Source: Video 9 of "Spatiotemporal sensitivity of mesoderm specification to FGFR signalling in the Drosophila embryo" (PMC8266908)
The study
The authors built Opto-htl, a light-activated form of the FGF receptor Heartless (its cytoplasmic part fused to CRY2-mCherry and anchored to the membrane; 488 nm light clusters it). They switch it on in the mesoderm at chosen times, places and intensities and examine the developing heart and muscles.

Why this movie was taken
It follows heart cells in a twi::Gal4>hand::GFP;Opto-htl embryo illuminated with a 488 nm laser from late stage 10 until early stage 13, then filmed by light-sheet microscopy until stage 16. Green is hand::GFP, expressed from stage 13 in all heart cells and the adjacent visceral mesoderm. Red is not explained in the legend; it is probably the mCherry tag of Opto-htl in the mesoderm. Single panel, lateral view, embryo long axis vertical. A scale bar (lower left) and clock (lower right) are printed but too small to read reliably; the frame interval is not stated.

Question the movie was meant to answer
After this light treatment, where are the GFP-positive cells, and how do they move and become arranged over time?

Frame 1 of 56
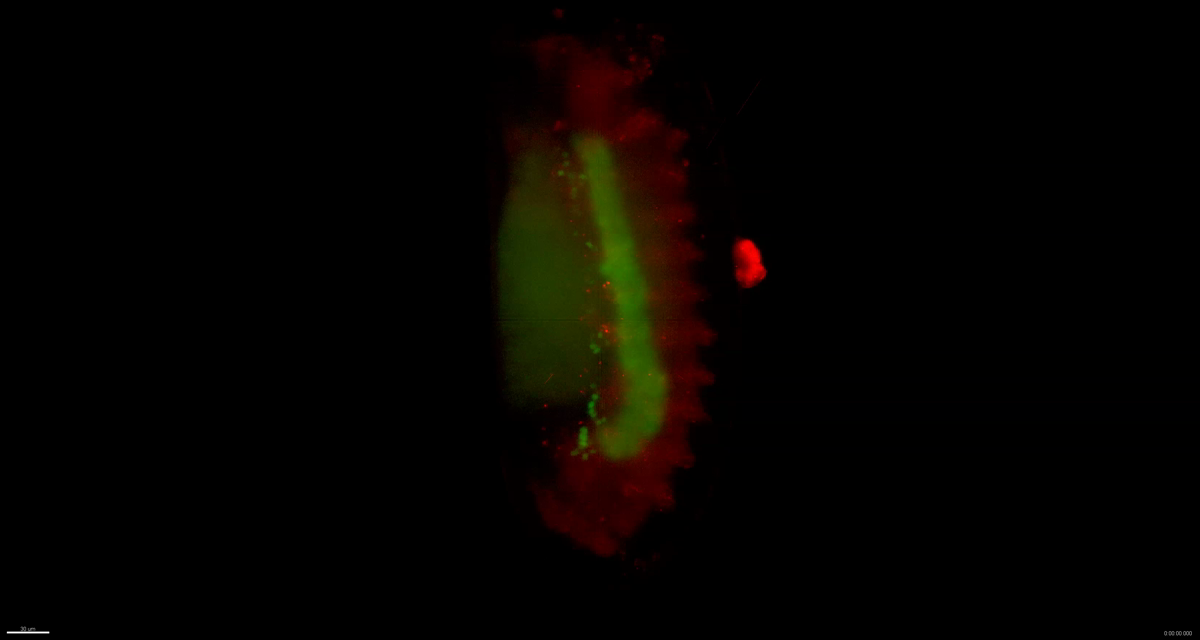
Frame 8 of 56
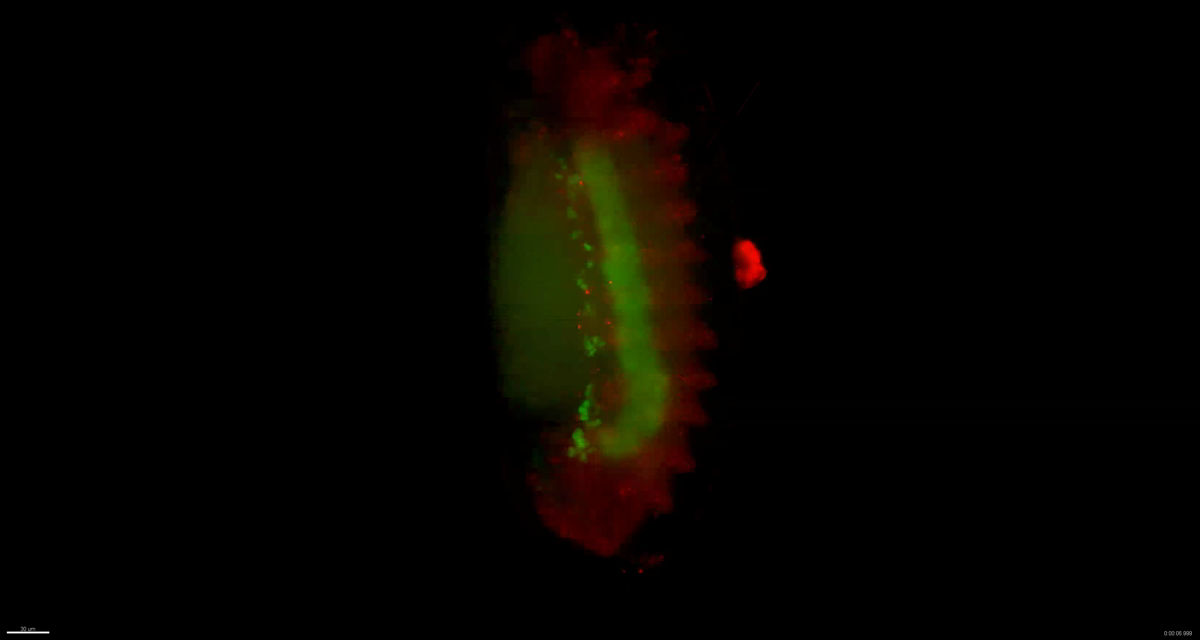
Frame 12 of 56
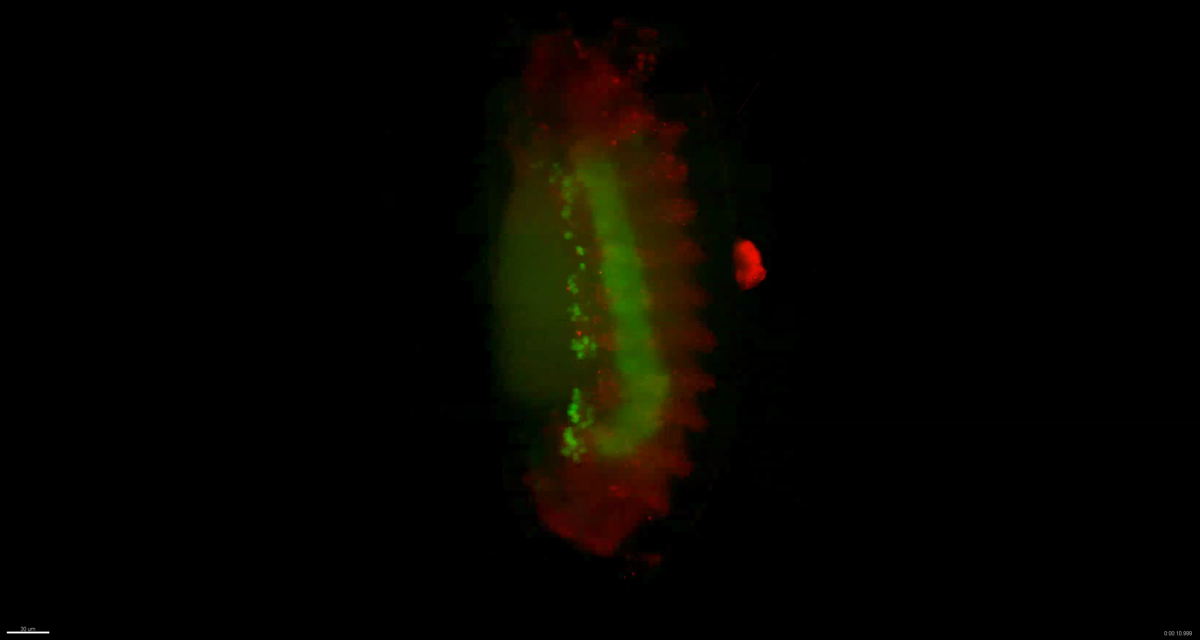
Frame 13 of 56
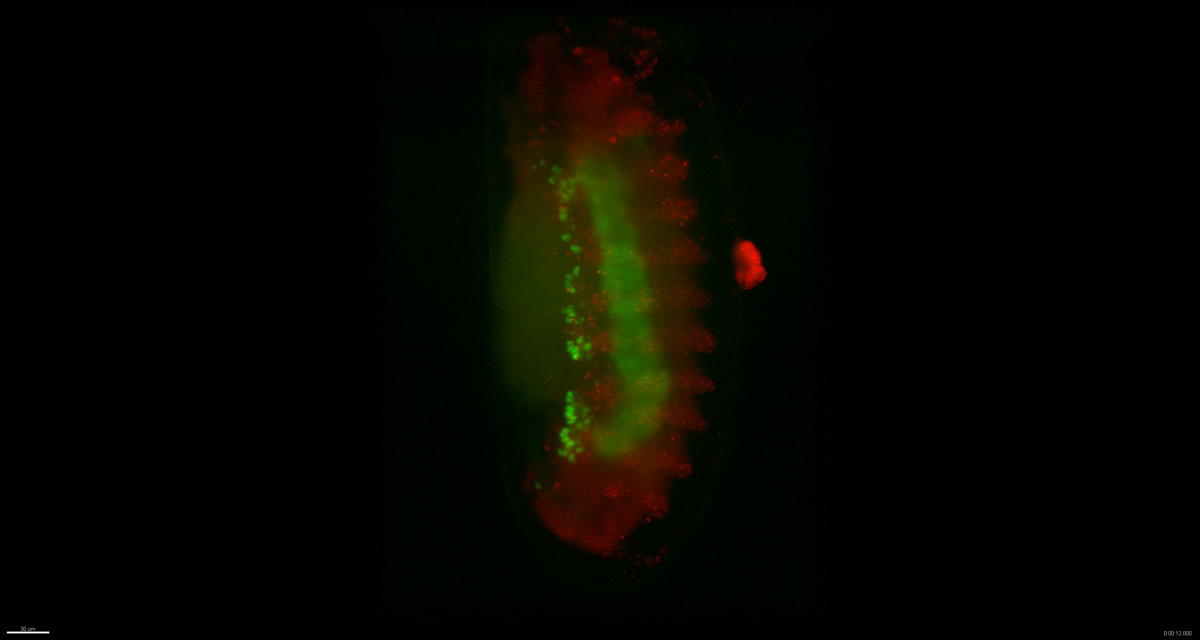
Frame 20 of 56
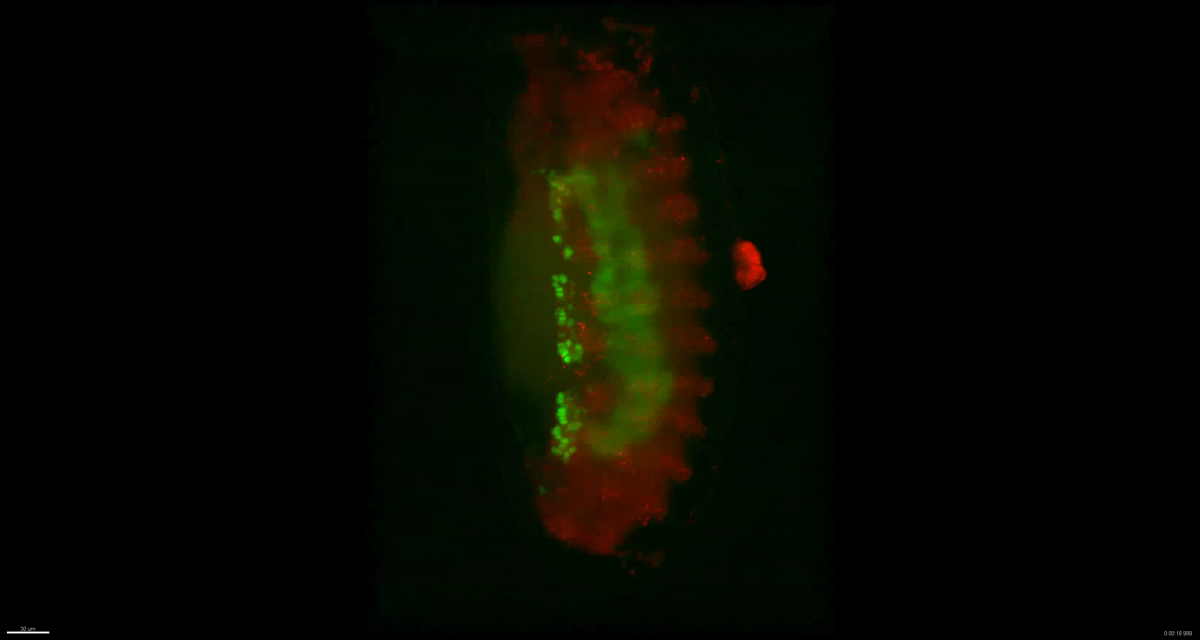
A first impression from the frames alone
The one-sided heart break matches one repeat of a clumped row and predates dorsal migration. The frames show heart cells first appearing as clumps of a few cells. By about frames 13-20 the middle clumps are spaced roughly like the ventral segments. The break sits where one more clump would be expected. It is present from frame 1, stays open as its neighbours brighten and move, and is never bridged by near-row cells. Heart cells are normally specified in segmentally repeated groups (established knowledge). My inference is that one hemisegment's heart cells were lost, never specified or misplaced before filming, rather than the row tearing during migration. Widespread receptor activation would not simply predict loss of one unit on one side, so either the response varies locally or this is a chance defect.

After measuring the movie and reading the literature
Heart row gap exists before cells migrate
In the one light-treated fly embryo filmed, one of the two heart rows already had a hole about nine-tenths of a body segment wide when its cells first became visible, so the hole did not tear open during the filmed migration; its cause is untested.

Tests that could not be run come first. No fate stain, no film before stage 13 and no second illuminated embryo were available among the movies, so the cause of this hole is untested. What follows describes one embryo, on one of its two sides.

The fly heart forms from two rows of cells that move up and meet along the back. In this embryo, lit during stages 10-13 to activate the FGF receptor Heartless, one row has a hole towards its posterior end. The first reader said that it predates movement and equals one missing repeat.

The first part holds. The stretch between detected nuclei is 33-40 pixels in frames 1, 5, 9, 17 and 21 and 32-42 through frames 27-46. The opposite row has four to seven nuclei at that level where this row has none or one. The dorsal view shows the same hole. By eye, none of three control movies has a lasting gap. Against this: a stricter threshold finds a larger early gap elsewhere that later fills; one spot narrows the gap in frame 13; and it shrinks to 18-23 pixels in frames 50-56, probably because the far row shows through.

The second part needs narrowing. Segments repeat every 43 pixels, clumps about every 34. The hole is 0.8-1.0 segment wide, but flanking clump centres are 47 or 66 pixels apart depending on one small clump. 'About a hemisegment' is fair; 'one clump in register' is not shown.

Failed specification or early loss is my best inference, at about 55%. The posterior group has no extra nuclei (14 versus 14), which weakens displacement, though its share of the green signal is higher (40% versus 33%). This side also lacks nuclei outside the hole: 9 of 16 missing ones. That fits a generally thinner row as well as a local deletion, and stage matching is approximate.

The source paper already says that the heart became discontinuous, citing this movie. Its Fig. 4D shows one more illuminated embryo with a detached posterior clump, while the illuminated hearts in Fig. 5C show no such detached group by eye. The nearest other paper, PMC4725337, reports missing heart hemisegments when Heartless signalling is reduced. A similar gap after activation would be unexpected, but one embryo cannot separate a light effect from chance. What is added is narrow: in this embryo the reported break was already present at first GFP signal, before the filmed migration.

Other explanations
1. Cells specified but misplaced into neighbouring groups (about 22%). For: both edges of the hole become thick, and the posterior group holds a larger share of green than opposite (40% in frame 21 versus 33% in opposite frame 15). Against: posterior nuclei are equal (14 and 14), absolute green there is lower (about 23,900 versus 33,000), and the side has fewer nuclei overall. Stage matching is approximate and nuclei overlap; not excluded.
2. Hand-negative heart cells in the hole (about 12%). Untested without stains; lasting silence makes it less likely.
3. Spreading defect before stage 10 (about 8%). Heterozygous Opto-htl embryos spread evenly in Supp. Fig. 1; this embryo's earlier stages were not filmed.
4. Tearing during filmed migration, or imaging shadow (about 3%). Frame 1 speaks against tearing. Red is low in the lane at y 370-385 from frame 30 (about 33-38 versus 48 in other troughs), which could suggest a shadow or less mesoderm, but the hole is also seen from dorsal, and a similar dark patch lies under the unbroken opposite row (by eye).

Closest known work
PMC8266908 (source, opened in passages): same embryo and break; no onset time, width or mechanism found.
PMC4725337 (opened): embryos lacking CHES-1-like and jumu miss whole rows of heart cells in random hemisegments (16.25% of embryos), with normal mesoderm migration; dominant-negative Htl gives the same defect. Same: hemisegment-scale gaps tied to Htl and specification. Differs: reduced signalling, fixed tissue. 
What is left as new: the timing in one embryo, namely that the reported break is already there at first Hand::GFP signal, before the filmed migration.
PMC2923630, PMC3634451, PMC6033539: found in searches, not opened.

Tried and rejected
Tearing during filmed migration: rejected, gap in frame 1. Simple late GFP onset: unlikely, other patches fill and this does not. One clump per ventral segment: rejected, about 34 versus 43 px. Missing body segment: rejected, red bands continue. Displaced unit in the posterior group: no excess nuclei (14 versus 14), but a higher green share, so only weakened. Automatic gap finding in the dorsal movie: unreliable outside frames 20-50. My earlier wording that this heart was otherwise over-populated is withdrawn: I did not count it against a control.

